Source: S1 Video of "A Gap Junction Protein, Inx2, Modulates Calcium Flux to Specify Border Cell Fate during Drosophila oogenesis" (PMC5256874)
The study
The authors lower or restore Inx2 in the somatic follicle cells that surround the germ line cells of the Drosophila egg chamber, and test its role in border cell specification, signalling, calcium and membrane traffic.

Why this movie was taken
It is the control for a live dye-uptake assay, to be compared with inx2RNAi egg chambers. Genotype c306-Gal4; UAS-Moesin:GFP. Dissected egg chambers were incubated for 2 minutes in FM4-64, a lipophilic dye that labels cell membranes, then moved to fresh medium and imaged by confocal microscopy (100X oil objective). The view is the anterior part of a stage 8 egg chamber. Red is FM4-64; green is Moesin:GFP, which outlines the anterior follicle cells. Left panel: red and green merged; right panel: the red channel alone. One frame every 15 s; the printed clock runs from 0.0 to 4.0 min. Scale bar 5 µm. The caption mentions an arrow as a marker.

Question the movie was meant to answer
What happens to the dye signal in control anterior follicle cells over a few minutes, where, and how often?

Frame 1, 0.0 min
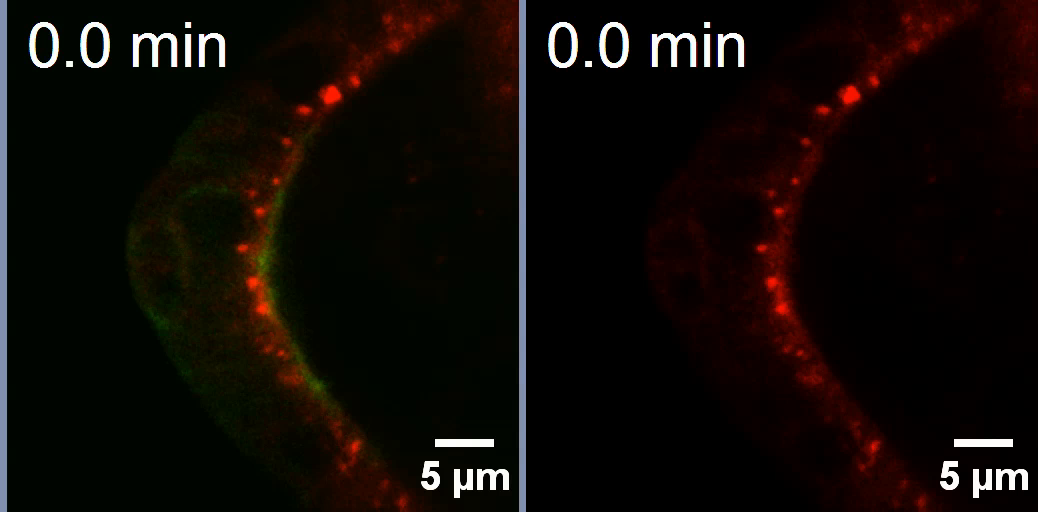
The anterior follicle cells of this egg chamber have already taken up membrane dye and hold it in discrete compartments just under their apical surface, the side facing the germ line. These somatic cells form an epithelium, curved here over the anterior tip, with its basal side outward and a nurse cell filling the dark interior. Moesin:GFP, which links cortical actin to the plasma membrane, is strongest along the apical cortex and fainter around the cell outlines. Large dark areas inside some cells are probably nuclei.

FM4-64 inserts into the outer leaflet of the plasma membrane and cannot readily cross it, so it normally enters a cell when membrane buds inward. The bright puncta, roughly 0.5 to 2 µm across, lie mostly on the follicle-cell side of the Moesin:GFP line, so they are probably endosomes or clusters of them. Some could still be dye-filled membrane folds at the germ line interface; a single time point cannot separate these. The basal surface and the nurse cell interior carry little dye, so the labelled membrane is concentrated apically.

The assay asks whether control cells keep internalising and moving this membrane, as a baseline for Inx2-depleted cells. Movement, fusion or new puncta would show active traffic.

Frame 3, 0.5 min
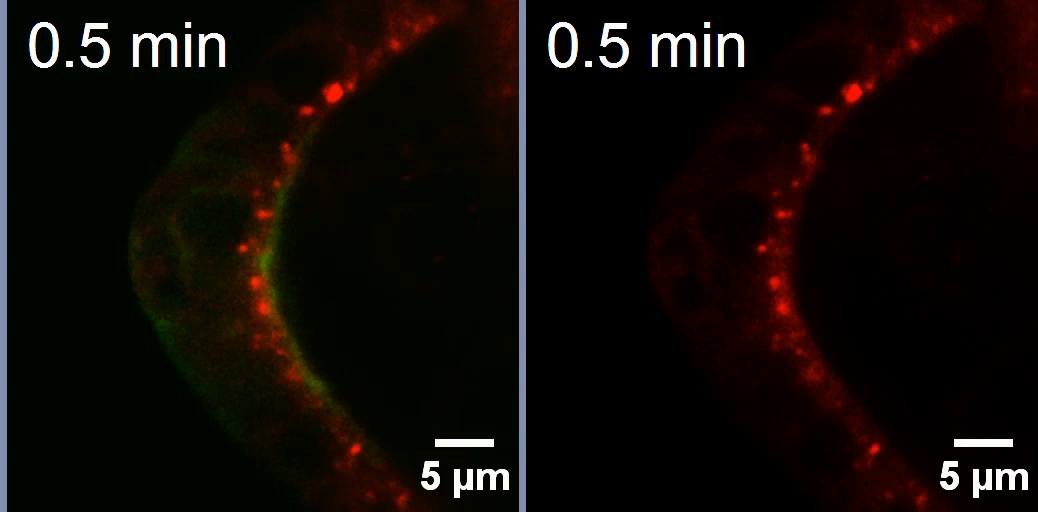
The follicle cells are rearranging their dye-filled compartments within the apical cytoplasm, though over these 30 s most of the larger ones stay put. Near the upper flank of the anterior tip, a single punctum gains a faint partner by 0.3 min, and by 0.5 min the two are of similar brightness, lying side by side about 1 µm apart. Closer to the tip, another punctum becomes elongated toward the apical cortex, as if a smaller carrier has come alongside it. Next to the largest compartment, a small punctum shifts closer without merging.

These independent changes make mobile endosomes more likely than fixed membrane folds, at least for the small puncta. The new partner could be a newly filled endosome, a piece split from its neighbour, or one entering the focal plane; 15 s sampling cannot tell. No fusion is clear yet, and the dye remains apical, with no obvious spread toward the basal side.

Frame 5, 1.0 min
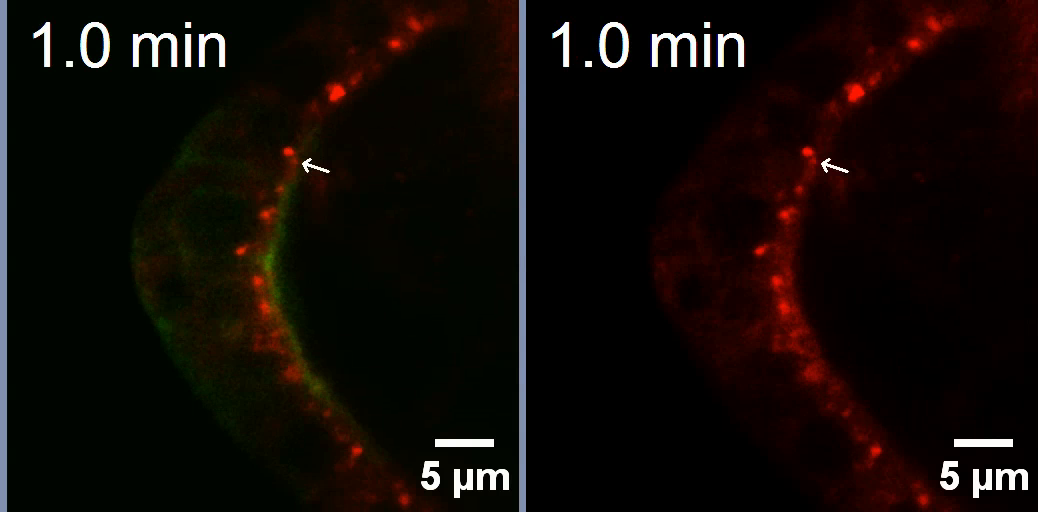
The follicle cells now show small dye-filled puncta on the apical side of larger endosomes, at two of the sites marked by arrows, as newly formed vesicles would look. Nearer the tip, the elongated endosome resolves by 0.8 min into a main body and a separate small punctum about 0.9 µm closer to the apical cortex; by 1.0 min the two touch. This could be a vesicle that has just budded from the apical membrane and is docking, or a short tubule pulled from the endosome.

On the upper flank, one member of the pair nearly doubles in brightness by 0.8 min and rounds up. Its partner keeps its strength and remains beside it at 1.0 min as the weaker spot under the arrow. The bright member therefore did not simply swallow its neighbour; it gained dyed membrane from elsewhere or moved into better focus. Another punctum extends a short tail toward the apical cortex, and the small neighbour on the tip side of the largest compartment fades almost completely without that compartment growing.

Diffuse signal rises by about a third at 0.8 min in follicle cells and also in the nurse cell, so that rise is not follicle-cell uptake. The local changes still show traffic at several separate apical sites within 30 s.

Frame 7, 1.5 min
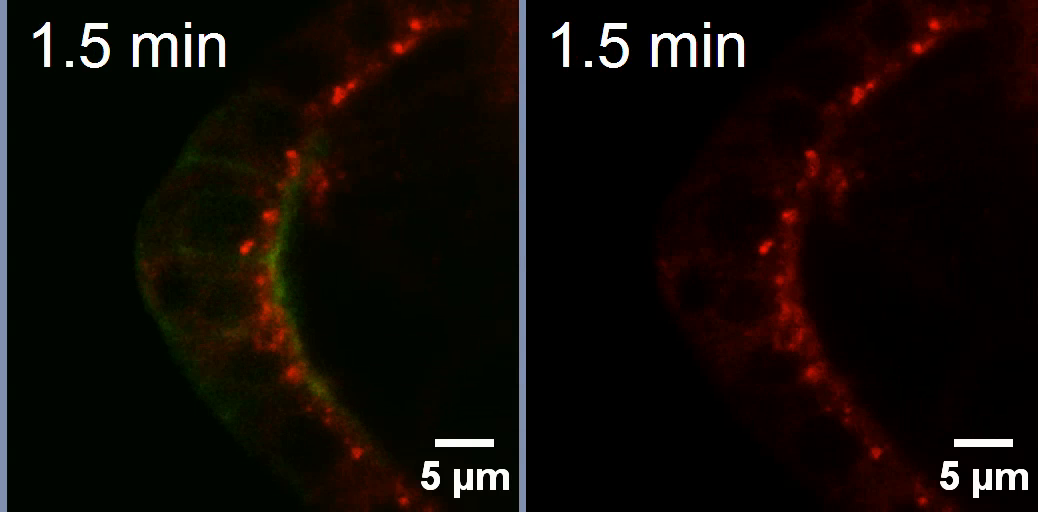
The follicle cells keep forming and reshaping apical endosomes, and a new punctum appears on the flank opposite the earlier events. There, where the arrow points at 1.3 min, a single small punctum gains a second of similar brightness about 0.8 µm away, and both are still present at 1.5 min. The first dims only slightly, so a newly filled vesicle is at least as likely as an equal split, though entry into focus would look the same.

On the upper flank, the compact body and its weaker neighbour stretch by 1.3 min into an irregular chain about 2 µm long, with a bright head and a broader, weaker tail at 1.5 min. The largest compartment narrows, becomes lobed along the apical surface and loses about a third of its signal. The punctum deepest in the cytoplasm rounds up, then becomes two-lobed. Tubulation and fission during membrane sorting could explain these shapes, as could neighbouring endosomes sliding past each other.

Across the Moesin:GFP line, a faint dye patch becomes a granular cluster on the germ line side. It could be nurse cell membrane or endosomes; a second nucleus coming into view at the tip shows that the focal plane is moving, so new uptake is not established there.

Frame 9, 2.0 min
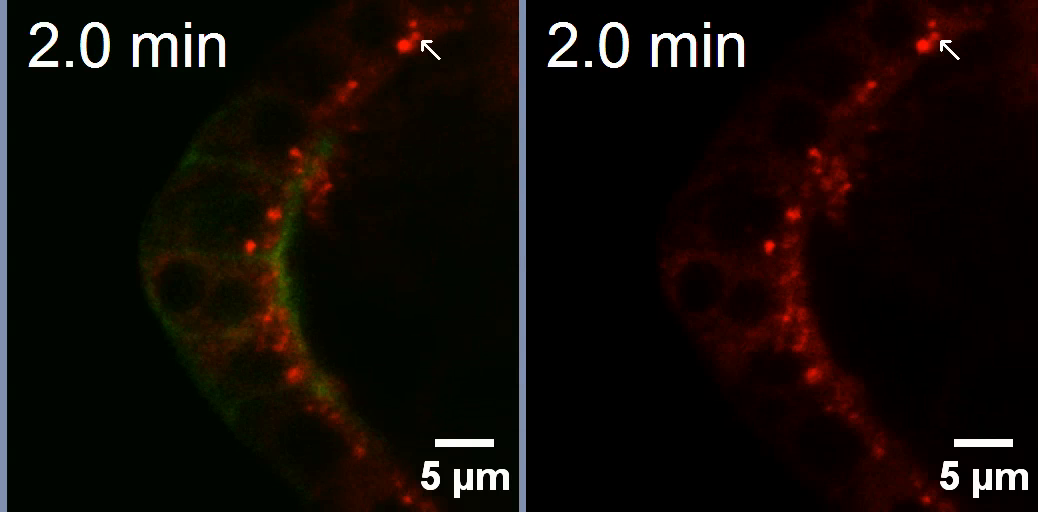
The follicle cells carry small endosomes beside larger ones, and the largest compartment on the upper flank gives way to a compact neighbour. By 1.8 min the large compartment has lost about half of its 1.0 min signal, while a small round punctum that was against its edge at 1.5 min stands about 1.9 µm away, under the arrow. By 2.0 min a weak streak spans them and the gap is about 1.3 µm. Because small puncta were already beside this compartment, the marked one could be a visiting or new vesicle as easily as a fragment pulled off by tubulation. The separate chain nearer the tip keeps its bright head while its tail weakens into a small spot.

Farther along this flank, one endosome gains roughly half again in brightness by 2.0 min, while its neighbour becomes two small puncta. The nearer of these, now marked, lies about 1.3 µm from the bright endosome. Membrane passing between them could explain both changes. The deepest punctum becomes compact again, so its two lobes did not lead to lasting fission.

The two nuclei at the tip become sharper and wider in section, which means the focal plane is moving through these cells. Their clearer dye rims and the more granular germ line cluster need not reflect spreading dye. The brightest compartments stay apical.

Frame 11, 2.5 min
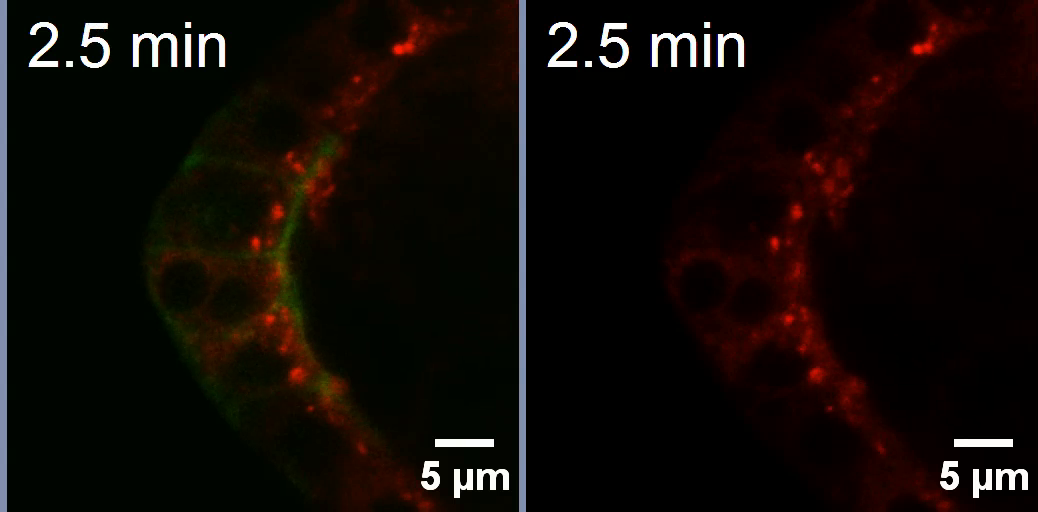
The follicle cells bring one small endosome against a larger one while dye is lost from another site. Farthest along the upper flank, the small punctum marked at 2.0 min is no longer separate at 2.3 min; instead a second lobe, about 0.9 µm from the centre of the round endosome, abuts it there and stays through 2.5 min. Their combined signal hardly changes, so docking of the small punctum is more likely than division of the large endosome.

Beside the former largest compartment, the joining streak is gone by 2.3 min. The dim body fades into haze and the compact punctum also shrinks by 2.5 min. Since both lose signal, they may have broken into smaller carriers or left the focal plane, and a completed split is not shown. Near the germ line cluster, the head of the former chain dims while the spot beside it ends the interval a little stronger, consistent with membrane transfer.

The deepest punctum gains a clearer small apical neighbour. Most of its shift of about 0.5 µm matches the movement of the nuclei and epithelium, about 0.3 µm, leaving too little to call transport. The brightest compartments remain apical.

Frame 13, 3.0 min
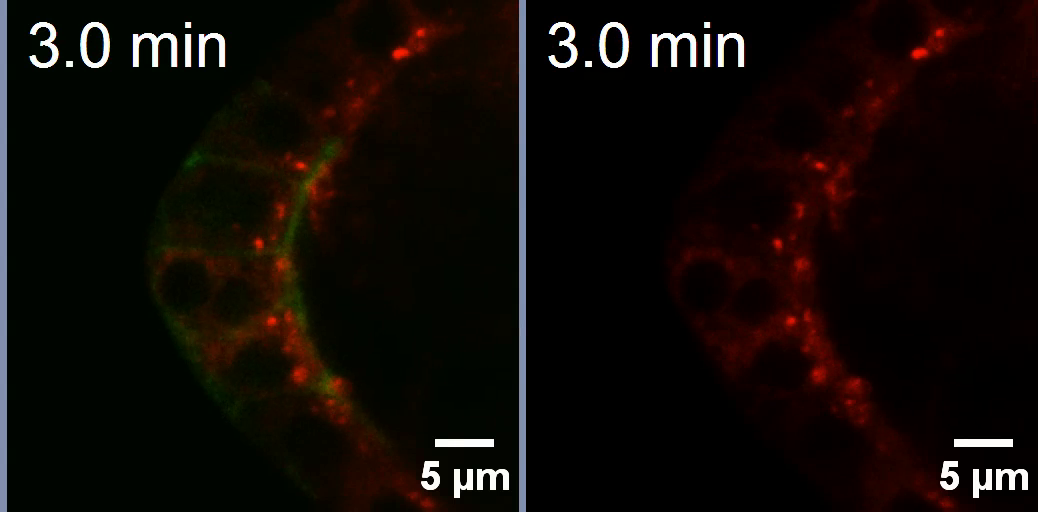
The follicle cells appear to complete two endosome mergers near the apical cortex. Farthest along the upper flank, the docked lobe and the round endosome become one oval body by 2.8 min, with almost the same total signal as the two lobes had; it stays single at 3.0 min. Beside the lateral border next to the germ line cluster, another pair of touching lobes persists at 2.8 min and becomes one bright punctum with a weak remnant by 3.0 min, again with little change in total signal. Conserved signal favours fusion over one lobe leaving focus, although unequal division of the second pair is still possible.

In the neighbouring cell toward the tip, a bright endosome stays compact at 2.8 min, then dims and stretches into a curved shape by 3.0 min, as tubulation might produce. The deepest bright punctum changes little. A much fainter spot about 2 µm farther from the apical surface becomes clearer; no track links it to an apical source.

Across the next border, diffuse apical dye condenses into a distinct punctum, and on the opposite flank a compartment gathers dye beside the apical cortex. These could be endosomes filling or entering focus. Neighbouring cells remodel independently, while most bright compartments remain apical.

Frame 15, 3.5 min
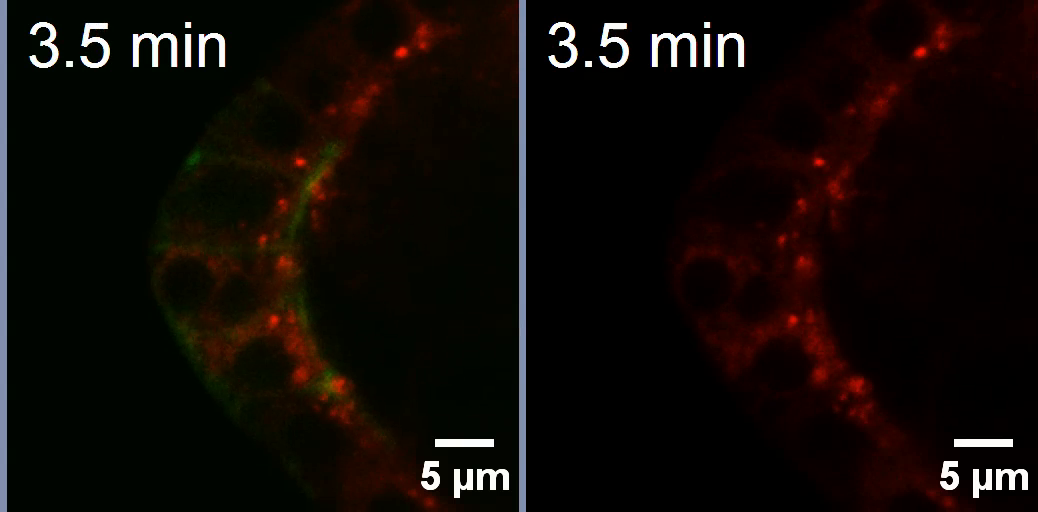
The follicle cells keep remodelling their apical endosomes, each on its own schedule. In the cell just above the tip, the endosome that had stretched into a curve is two-lobed by 3.3 min, then draws back into a compact body with a weak tail by 3.5 min. The curve was therefore probably a transient tubule or a docked neighbour, not the start of a clear split. The deepest bright punctum, which had been dimming slowly since 2.0 min, loses about another third of its signal and elongates by 3.5 min, as it might when membrane is sorted out of it, although tilting out of focus would look similar.

The faint spot beyond it stays about 2 µm away throughout, so it shows no inward movement. Across the border, the newly condensed punctum persists and broadens, so it was not a one-frame flicker. On the opposite flank, the compartment beside the apical cortex grows further, while the merged endosome farthest along the upper flank fades. Opposite changes in separate cells fit local filling and emptying, but a slowly shifting focal plane could also produce them.

Beside the upper lateral border, the merged-looking punctum stays single with steady brightness and its weak remnant is no longer distinct, which favours merging without proving it.

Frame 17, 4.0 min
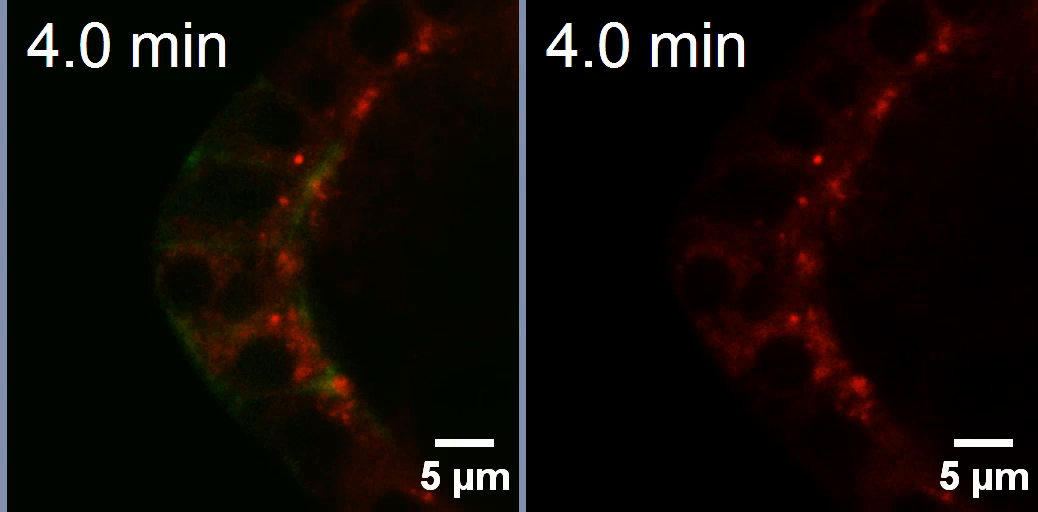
The follicle cells keep gathering dyed membrane into some apical endosomes while others lose it, so remodelling continues to the end of the record. High on the upper flank, a diffuse patch condenses by 3.8 min into a bright, two-lobed body, and a weaker punctum on its basal side fades. Clustering or fusion of small endosomes could do this, as could a focal shift, since a nucleus nearby also sharpens. Next to that nucleus, the merged endosome farthest along the flank loses about two thirds of its signal by 4.0 min, so gain and loss occur a few micrometres apart.

The deepest bright punctum is still distinct at 3.8 min but almost gone by 4.0 min. It may have been broken up by sorting or have left focus. The punctum across the border spreads into a grainy patch, so its condensation was temporary. Beside the upper lateral border, the single punctum stays compact, still consistent with merging.

Over 4 min, these control cells show repeated, unsynchronised appearance, docking and remodelling of endosomes at many apical sites, with no clear basal transport. Individual fusions and fissions remain unproven in a single plane.

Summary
The anterior follicle cells have taken up FM4-64-labelled membrane and keep reorganising it in compartments, probably endosomes, beneath the apical cortex facing the germ line. FM4-64 crosses membranes poorly, so internal puncta imply endocytosis, much of it before imaging began. At 0.0 min, puncta already line the follicle-cell side of the apical Moesin:GFP signal. At 0.8 min a small punctum separates on the apical side of an endosome near the tip, and at 1.3 min a second punctum appears beside another on the opposite flank. The largest compartment loses most of its signal between 1.0 and 2.3 min, while a compact neighbour stands apart from it at 1.8 min. Farthest along the upper flank, a small punctum marked at 2.0 min docks on a round endosome by 2.3 min and the two look merged by 2.8 min, with nearly constant combined signal. A second pair, beside a lateral border, becomes one by 3.0 min. Other puncta dim, stretch or condense through 4.0 min, independently in neighbouring cells. Haze rises by about a third at 0.8–1.0 min, in the nurse cell too, and largely falls back; nuclei then widen in section, so the focal plane moves. The brightest compartments stay mostly apical, with no tracked transport toward the basal side.

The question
Largely answered for place, only roughly for rate. In control cells small dye puncta repeatedly appear at or near the apical cortex, often beside larger endosomes, and then dock, merge, elongate or fade. Arrows mark five sites within about 1.3 min (0.8, 1.0, 1.3, 1.8 and 2.0 min), four on the tip and upper flank and one on the opposite flank; the clearest newcomers are at 0.8 and 1.3 min. The 1.0 min spot may be a persisting earlier partner, and the 1.8 min punctum already lay beside the large compartment. Most 30 s intervals contain changes at two or more sites. This is a rate of visible remodelling, not of endocytosis: no inward budding is resolved, and focal movement and 15 s sampling prevent a reliable count. This movie alone cannot show dependence on Inx2. The companion inx2RNAi movie has fewer puncta throughout, including at its start, and three arrows, which fits reduced uptake, but it is one egg chamber with its own display settings.

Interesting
1. Two small, round nuclei at the tip, roughly 3 to 4 µm across and both clear by 1.8 min, lie in dye-rich cytoplasm. They could belong to the two polar cells that differentiate at the anterior end (PMC7589894), which may internalise or distribute membrane differently (identity moderately likely, difference uncertain). Fasciclin III labelling with dye measurements through full z-stacks would test both.

2. A granular dye cluster, first faint at 0.8–1.0 min, lies on the germ line side of the apical Moesin:GFP line at 2.0 min and persists, less granular, at 4.0 min. It could be nurse cell endosomes or folded germ line membrane (low confidence, because focus shifts). A germ line membrane marker and fast z-stacks could separate these; blocking dynamin only in the germ line would test uptake.

3. On the flank opposite the earlier events, a compartment gathers dye steadily from 2.3 to 4.0 min beside the apical cortex, while several discrete puncta elsewhere dim. Dye may be passing from early endosomes to later or recycling compartments, or the focal plane may be moving into it (low to moderate confidence). Simultaneous Rab5, Rab7 and Rab11 imaging through z-stacks, with a short dye pulse, would test this.

